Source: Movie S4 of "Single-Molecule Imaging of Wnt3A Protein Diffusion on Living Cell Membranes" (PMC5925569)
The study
The authors attach a fluorescent dye to purified mouse Wnt3A, add it at 1-2 nM to living Drosophila cells, and image and track single molecules to learn how the protein interacts with the plasma membrane.

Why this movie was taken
To look at labelled Wnt3A where neighbouring cells meet. Drosophila S2 cells, which do not express the Wnt receptor Frizzled or Wnt proteins, were grown densely on concanavalin A, which makes them flatten into a broad thin "skirt" around the nuclear region, until skirts touched or lay close together. There is one panel: a white-light image at the start, and single-molecule fluorescence (635 nm laser, inclined-sheet illumination) later. Bright spots are dye-labelled Wnt3A, most likely ATTO680; the dye is not named on the frames. The grey line appears to be the drawn cell boundary. Camera rate in the study was 20-30 ms per frame; the printed clock runs from 0 to 99.90 s. Scale bar 10 µm.

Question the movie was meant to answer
How does labelled Wnt3A behave at the border between adjacent S2 cells, and does it pass from one cell to the other?

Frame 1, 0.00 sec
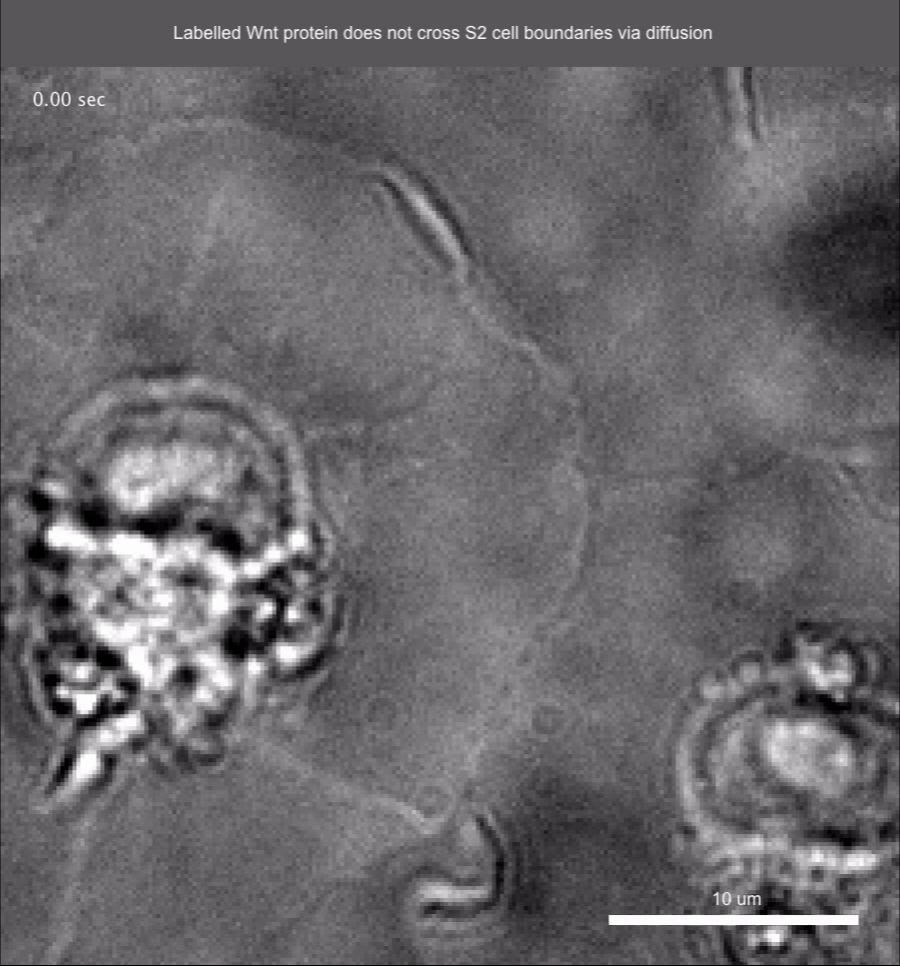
Two flattened S2 cells meet here, and the experiment asks whether Wnt3A held on one cell's surface can move onto the next. Concanavalin A binds sugars on surface glycoproteins, so each cell spreads against it into a thin, actin-supported skirt around a thick centre. In the left cell, a smooth dome, probably the nucleus with its nucleolus, sits beside refractile granules and vesicles. Its skirt reaches about 10 µm to a faint curved margin facing the cell at lower right. Thicker, high-contrast stretches along that margin are probably folded or ruffled membrane, and lines converging at its lower end suggest another skirt edge there.

Wnt3A normally carries a palmitoleate lipid and signals through Frizzled and LRP5/6 (Arrow in flies). With no Frizzled here, any retention must depend on other partners, such as heparan sulphate proteoglycans or the bilayer itself. Bound molecules could diffuse laterally in two dimensions, but touching cells still have separate membranes, so crossing would require release and rebinding, a handover between surfaces, or a membrane bridge.

This white-light frame maps the cells but shows no Wnt3A. It also cannot tell whether the skirts touch, overlap or leave a narrow gap, which matters for interpreting any later crossing.

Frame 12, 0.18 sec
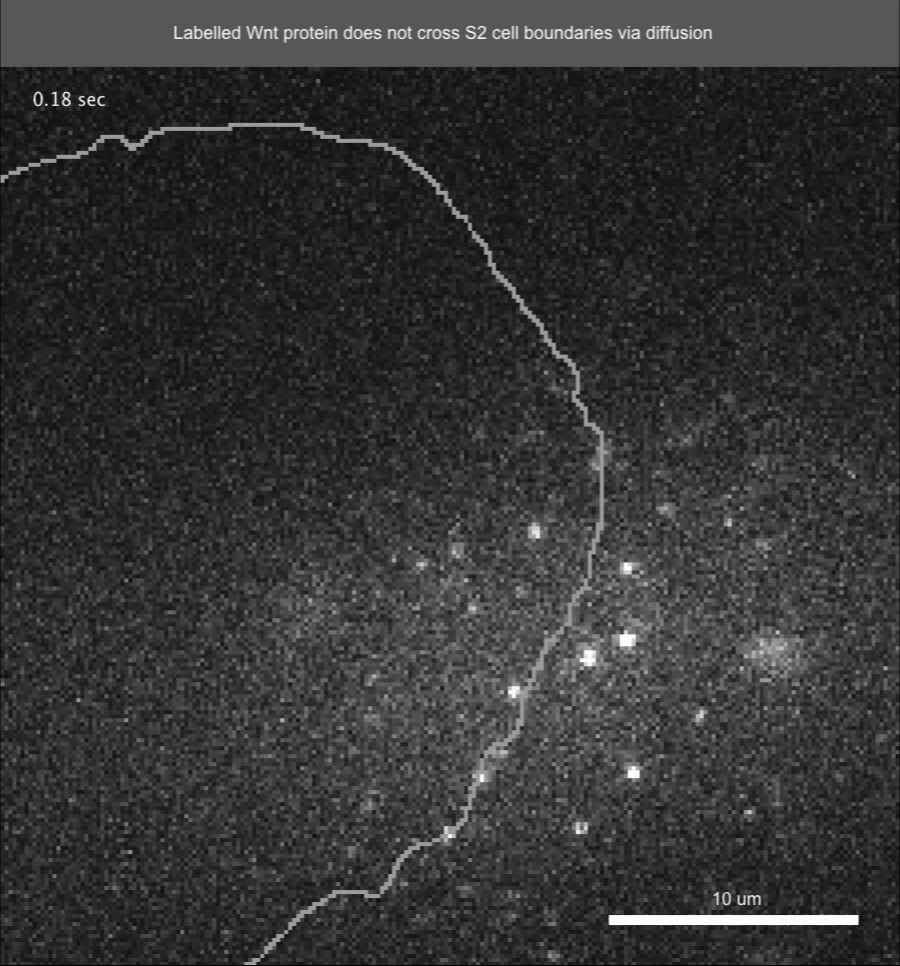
Labelled Wnt3A is already attached to both cells, so receptor-free S2 skirts can hold it without Frizzled. Compact spots lie on either side of the traced margin, with more of the brighter ones on the right-hand cell's skirt. Protein free in water would move micrometres within a 20-30 ms exposure and smear, so these molecules are probably slowed by membrane or proteoglycans. Some could instead be stuck to the coated glass, since Wnt3A carries sugars that concanavalin A can bind. The brightest may be clusters or carry several dyes.

A few spots sit on or beside the margin, too close to assign to one cell. The diffuse patch near the right cell's thick body need not be Wnt3A on raised membrane or in a vesicle: a companion movie of the same study, with heat-inactivated Wnt3A, shows similar patches beside a cell body, so the cell's own fluorescence is at least as likely.

Signal concentrates around the lower border, probably because the laser lights only that region, so empty skirt elsewhere does not show absent binding. One fluorescence snapshot cannot yet show diffusion or crossing.

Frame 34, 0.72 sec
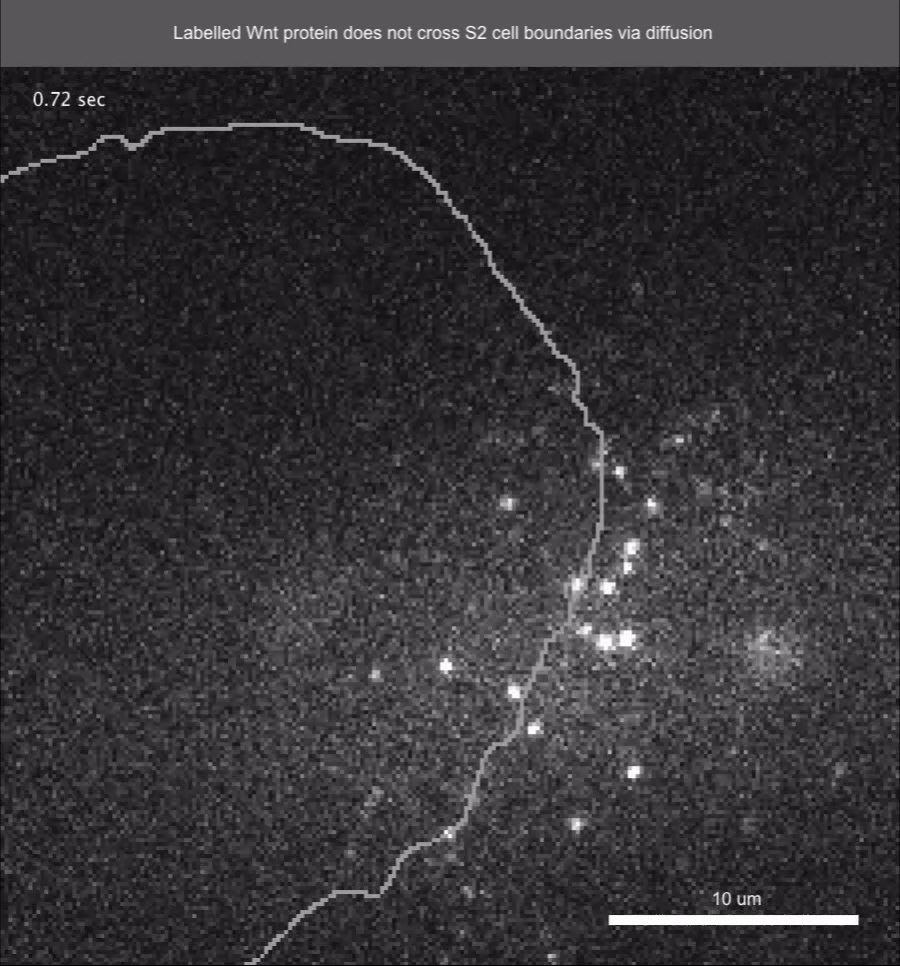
Wnt3A is now seen in at least two states on these receptor-free skirts: some molecules hold their place while others change position within half a second. Fixed spots include one just left of the margin and two on the right cell, consistent with anchored proteoglycans, trapped complexes or attachment to the coated glass. On the left skirt, a spot probably shifts by more than a micrometre, as expected for loose lateral diffusion, although release and fresh binding could look the same.

The right cell gains bright spots along its edge, roughly doubling the number there. One appears early and then stays put, suggesting capture; others may have diffused in or landed from the medium.

Near the lower margin, a spot on the left side is followed by one just across the line. This could be a crossing, but also separate molecules binding and leaving, or movement within one cell's membrane if the traced edge is slightly off. It neither demonstrates transfer nor excludes it.

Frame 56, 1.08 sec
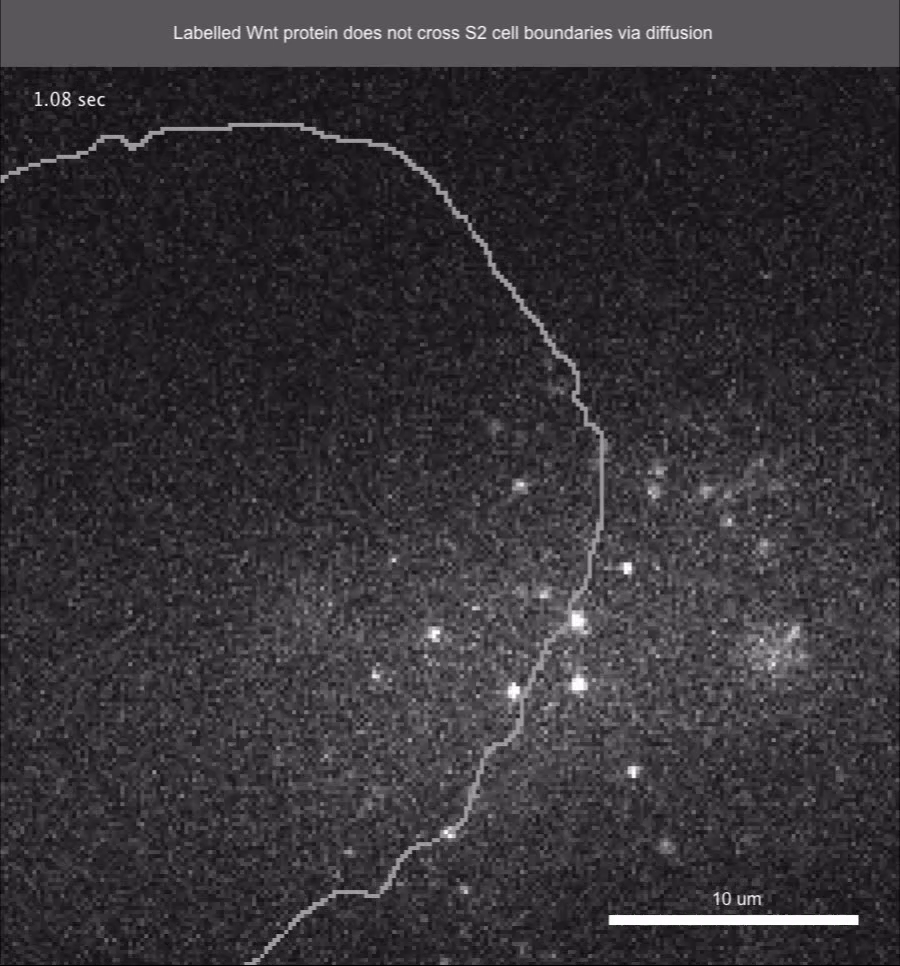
Wnt3A occupancy on the right cell's edge turns over within a third of a second: the crowd of bright spots along the margin thins to a few. Two of them hold position to 0.90 s and are gone by 1.08 s, so these immobile molecules detached, bleached or entered a dark state. Either way, much of the earlier gain was transient.

Other molecules probably roam. A spot on the left skirt advances in successive steps, about 1.3 µm overall, consistent with diffusion of order 1 µm²/s, plausible for a loosely held membrane protein. A right-cell spot probably drifts a similar distance or more, staying on its own side. Meanwhile, the spot left of the lower margin and two right-cell spots stay fixed, supporting two mobility states.

The spot suspected of crossing has vanished, so that case stays unresolved. Signal on the left of the margin at 0.90 s is followed by one on the line, but crowding prevents confident linking; no clear transfer is seen.

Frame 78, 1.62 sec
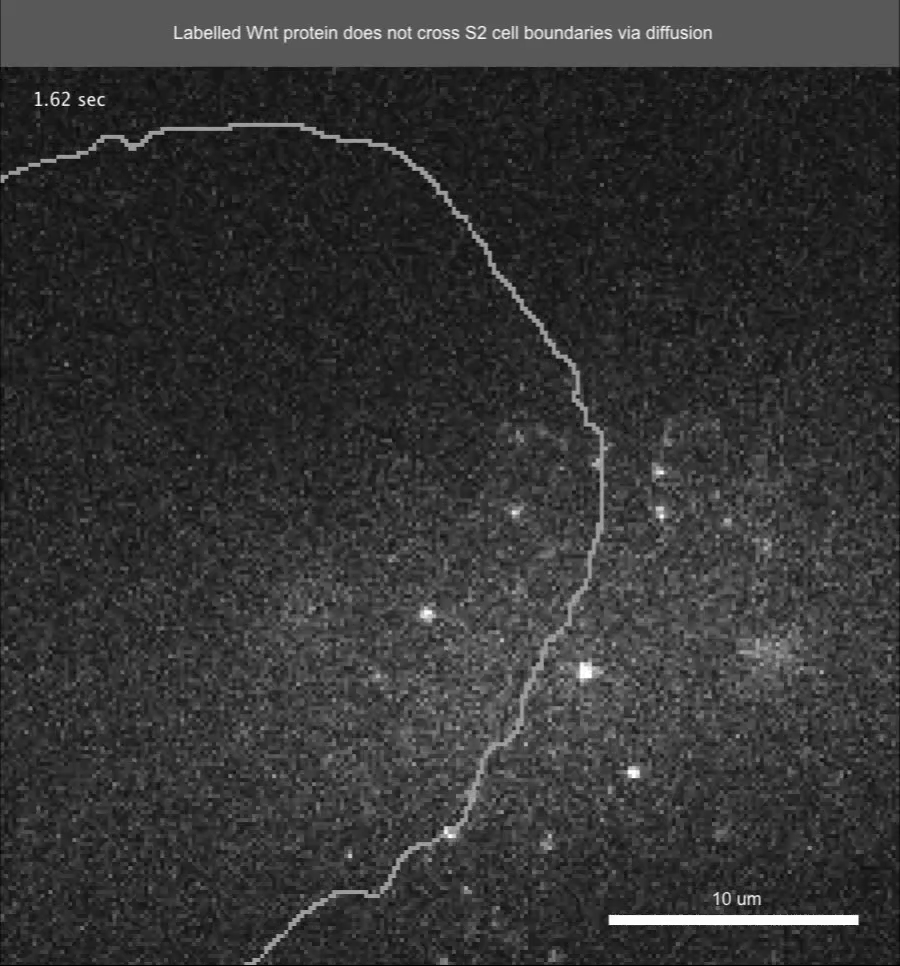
Wnt3A signal in the contact zone keeps falling, from about 19 bright spots at 0.72 s to 8 now, and the crowd at the middle of the margin drops to one. This comes early in laser exposure, so bleaching of molecules already bound probably drives much of the loss, alongside detachment. The anchored molecule just left of the line holds its place at 1.26 s and is gone by 1.44 s; fixed molecules do not drift away, so it bleached, went dark or detached.

The spot straddling the line at 1.08 s is followed by one about 1 µm inside the right cell. This may be one molecule moving, but its start cannot be assigned to either membrane, and two nearby spots then become one, so it is no evidence for transfer.

The remaining bright right-cell spot moves about 0.5 µm in each 0.18 s. That is an ordinary step for a loosely held membrane protein, so confinement is not shown. On the left skirt, the roamer seen at 1.08 s is probably still the same molecule, now drifting another 0.9 µm without approaching the margin. Fixed spots on the right skirt and lower margin persist.

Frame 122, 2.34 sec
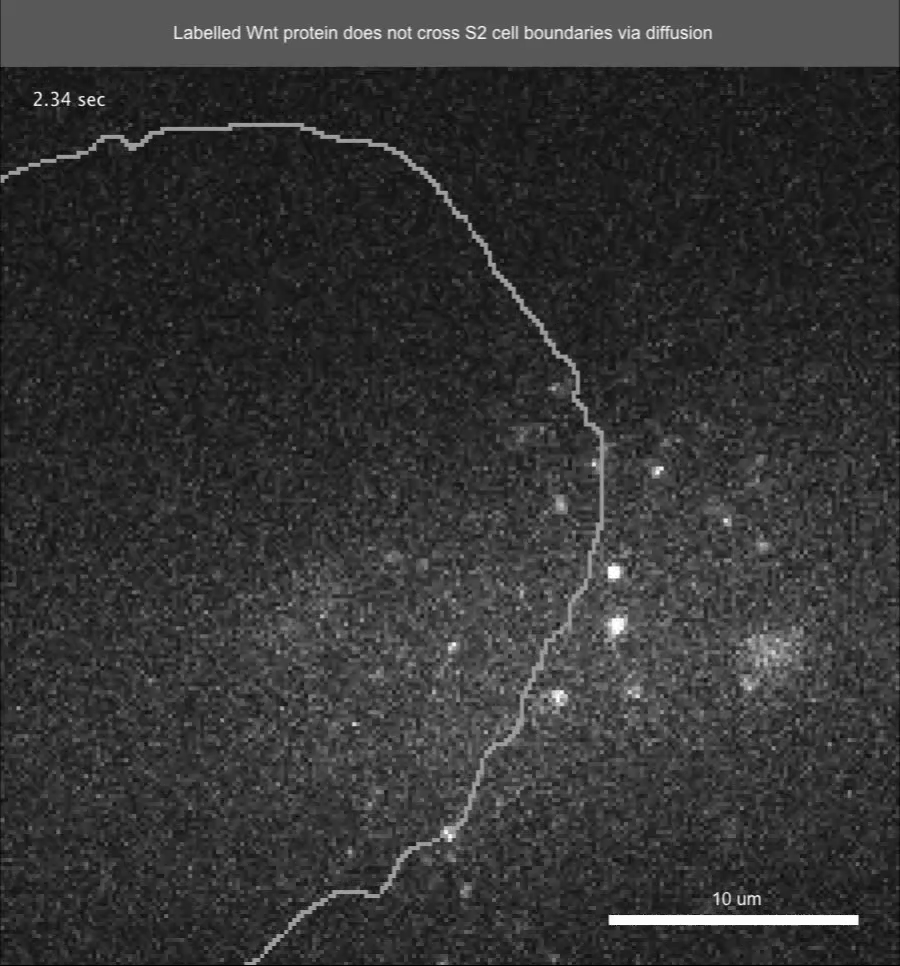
Wnt3A next to the margin stays mobile, but its movement keeps to one side. The bright molecule on the right cell's edge travels about 2.2 µm in uneven steps, running roughly parallel to the margin. An upper left-skirt spot is probably one molecule drifting about 1.8 µm toward the line and ending roughly 1.5 µm short, so it has not yet tested the barrier.

The right edge gains a few bright spots, but the contact zone still holds only about eight, under half its 0.72 s peak, so the early loss has stopped rather than reversed. One new spot at 2.34 s has no visible left-side source just before it, suggesting landing from the medium. Another appears at 1.98 s, is absent at 2.16 s and returns bright almost in place, consistent with dye blinking or a second capture there.

On the left skirt, a molecule appears at 1.80 s and then stays fixed, suggesting anchoring. A stationary right-cell spot disappears after 1.98 s. The lower-margin spot persists, and no crossing is evident.

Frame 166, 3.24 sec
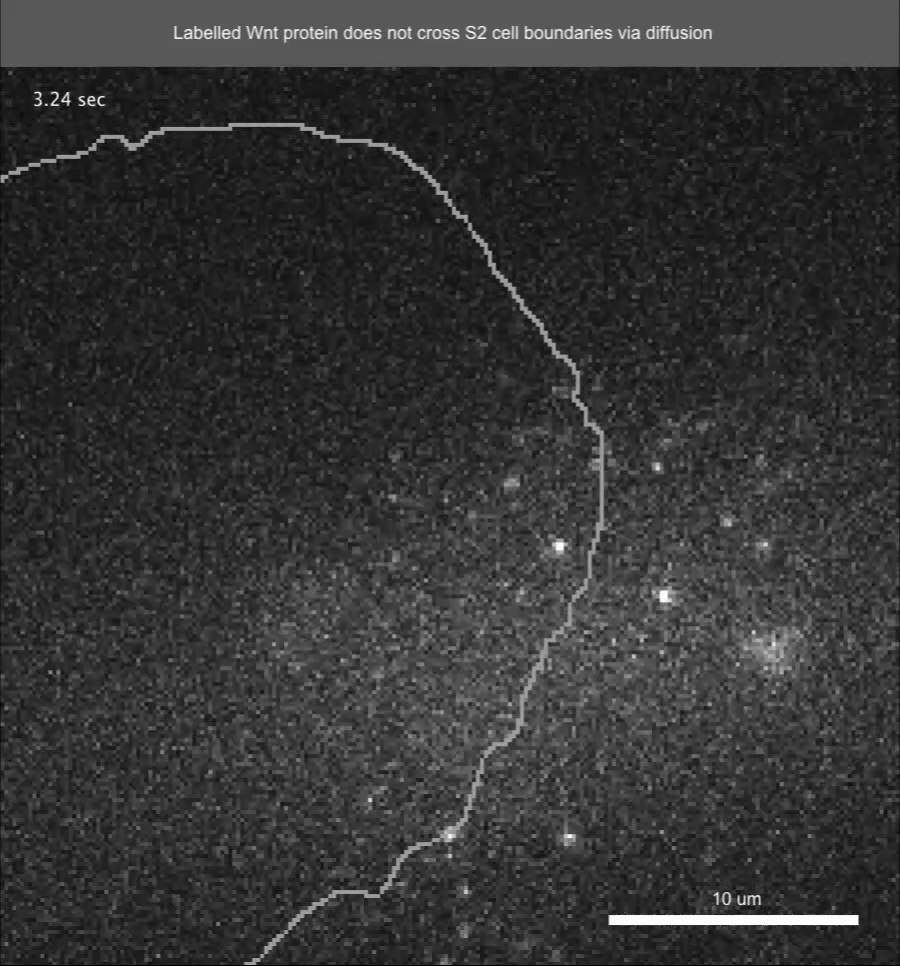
A single Wnt3A molecule on the left skirt now appears to switch from roaming to held. It covers about 1.8 µm between 2.34 and 2.70 s, running alongside the margin, then stays within about 0.2 µm until 3.24 s, roughly 1.2 µm short of the line. It probably met a proteoglycan, a cytoskeleton-linked protein or the coated glass, so at least some mobility states can interconvert.

On the right cell, the edge crowd collapses between 2.52 and 2.70 s. One molecule slides about 1 µm along the margin, coming within about 1 µm of it, then vanishes with no new spot opposite, which favours bleaching or detachment over handover. The surviving bright molecule travels nearly 3 µm, deeper into its own cell.

The left-skirt molecule anchored since 1.80 s is gone by 2.70 s. Low on the right-hand side a spot stays fixed from 2.52 s; a molecule had drifted up to that place by 2.16 s, so one already on the surface was probably caught there, though landing from the medium is possible. The lower-margin spot persists, and no crossing is seen.

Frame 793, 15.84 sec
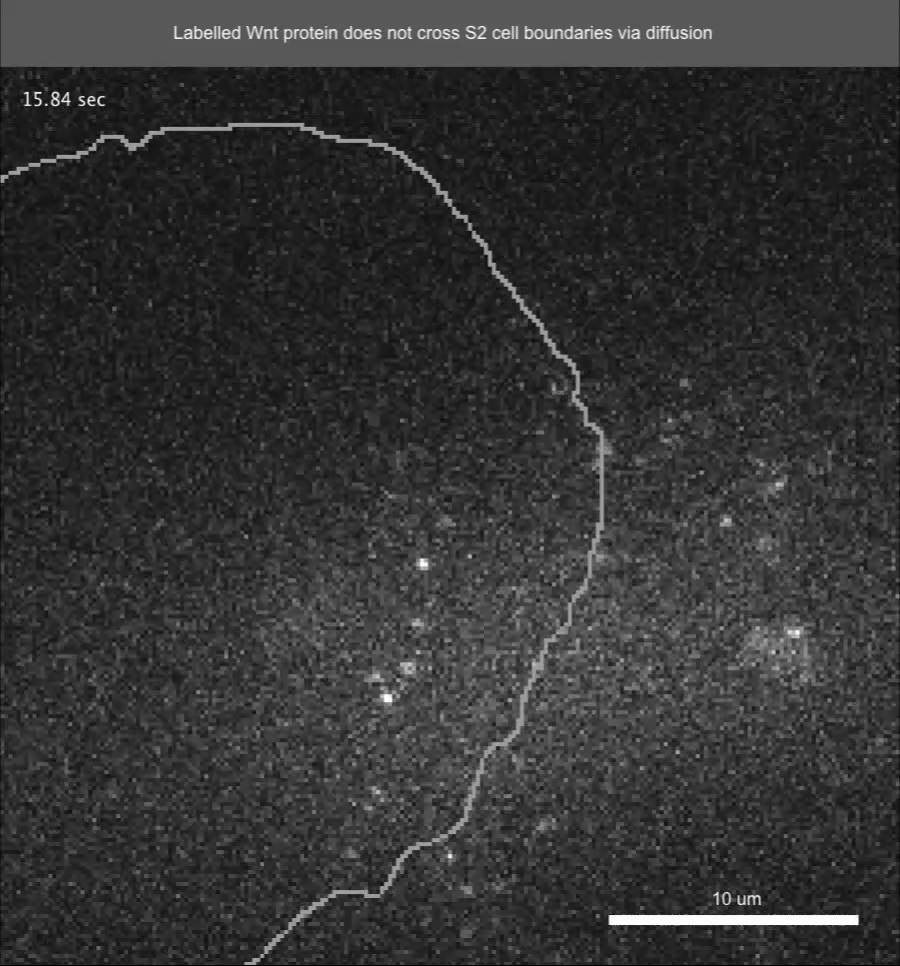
Wnt3A on both skirts turns over almost completely in these 12.6 s, except at a few holding sites. One right-cell spot stays put throughout, and another beside the diffuse patch is lit in most views. Such persistence fits immobile anchoring, attachment to glass, or clusters carrying several dyes, since single dyes usually bleach sooner.

The place where the left-skirt molecule arrested is empty from 3.96 s, then lit again from 4.86 to 7.20 s within about 0.1 µm, so the site was reused or a dye blinked. At 7.02 s a second molecule already sits about 0.4 µm from the line beside it, so the spots near the line afterwards need not be the held one released. The lower-margin spot is lost after 4.68 s.

Molecules also linger along the right edge: two wander there for about 2 s each, 1-3 µm inside, and stay on their side. A left-skirt molecule nears to about 1 µm by 11.70 s and is gone at 11.88 s. The spot just right of the line at 13.68 s appears 1.6 s after that last sighting, 3 µm away, and stays fixed, so fresh capture is likelier than crossing. By 15.84 s the brightest left-skirt molecules lie about 4.5-6 µm from the margin.

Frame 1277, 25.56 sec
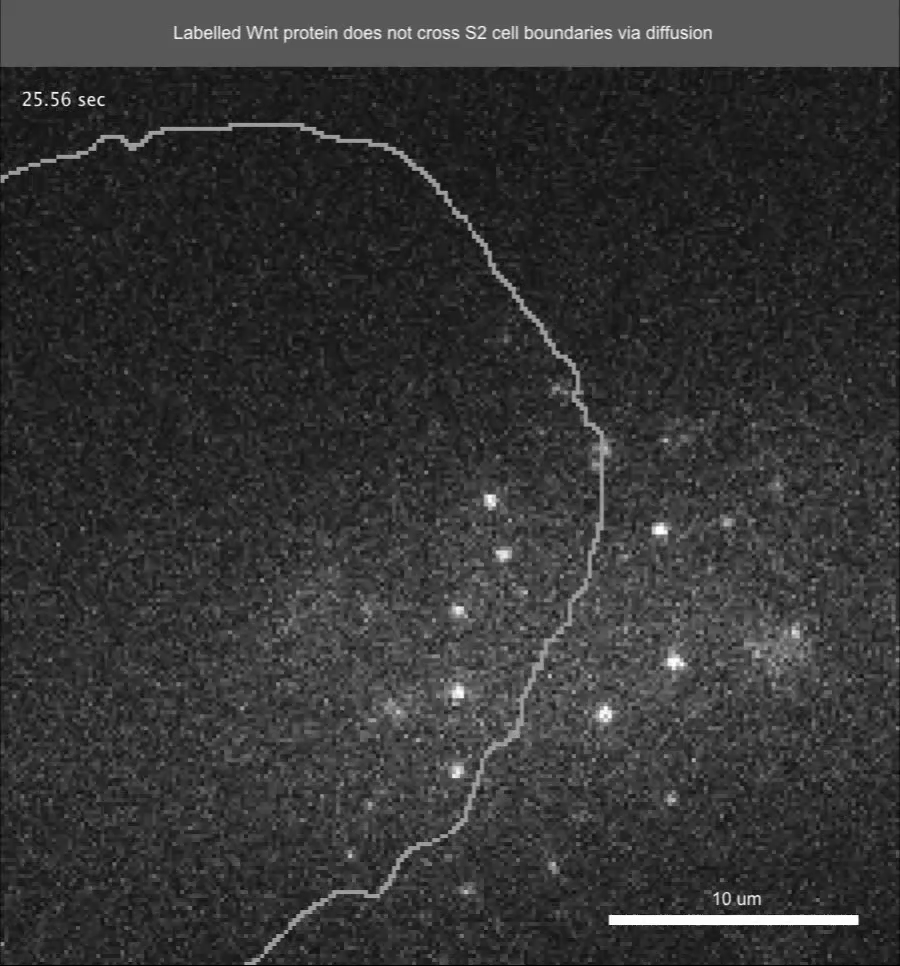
Wnt3A on the left skirt now presses against the border and stays on its own side. A molecule reaches the lower margin at about 22 s and is followed at 0.18 s steps until 25.56 s. It touches the line repeatedly, mostly 0.2-1 µm inside, without a clear excursion beyond. Diffusing freely at about 0.7 µm²/s it would typically spread 3 µm in that time, so the edge probably reflects it, or something there holds it loosely.

The right cell shows the mirror image. A bright molecule sits on the line from 16.56 to 17.46 s, slides about 2 µm along it, strays up to 0.9 µm into the right cell and is lost after 18.18 s. The spot 2.4 µm inside that cell from 18.36 s is fixed and over 2.5 µm from the last position, so it probably landed separately.

Elsewhere, arrivals replace losses: between 25.02 and 25.56 s the left skirt gains several bright molecules, consistent with landing from the medium. Two held left-skirt molecules are lost at about 20.5 and 21.2 s by bleaching, detachment or release. The long-lived right-cell spot never moves despite fluctuating brightness, reinforcing immobile anchoring or glass attachment.

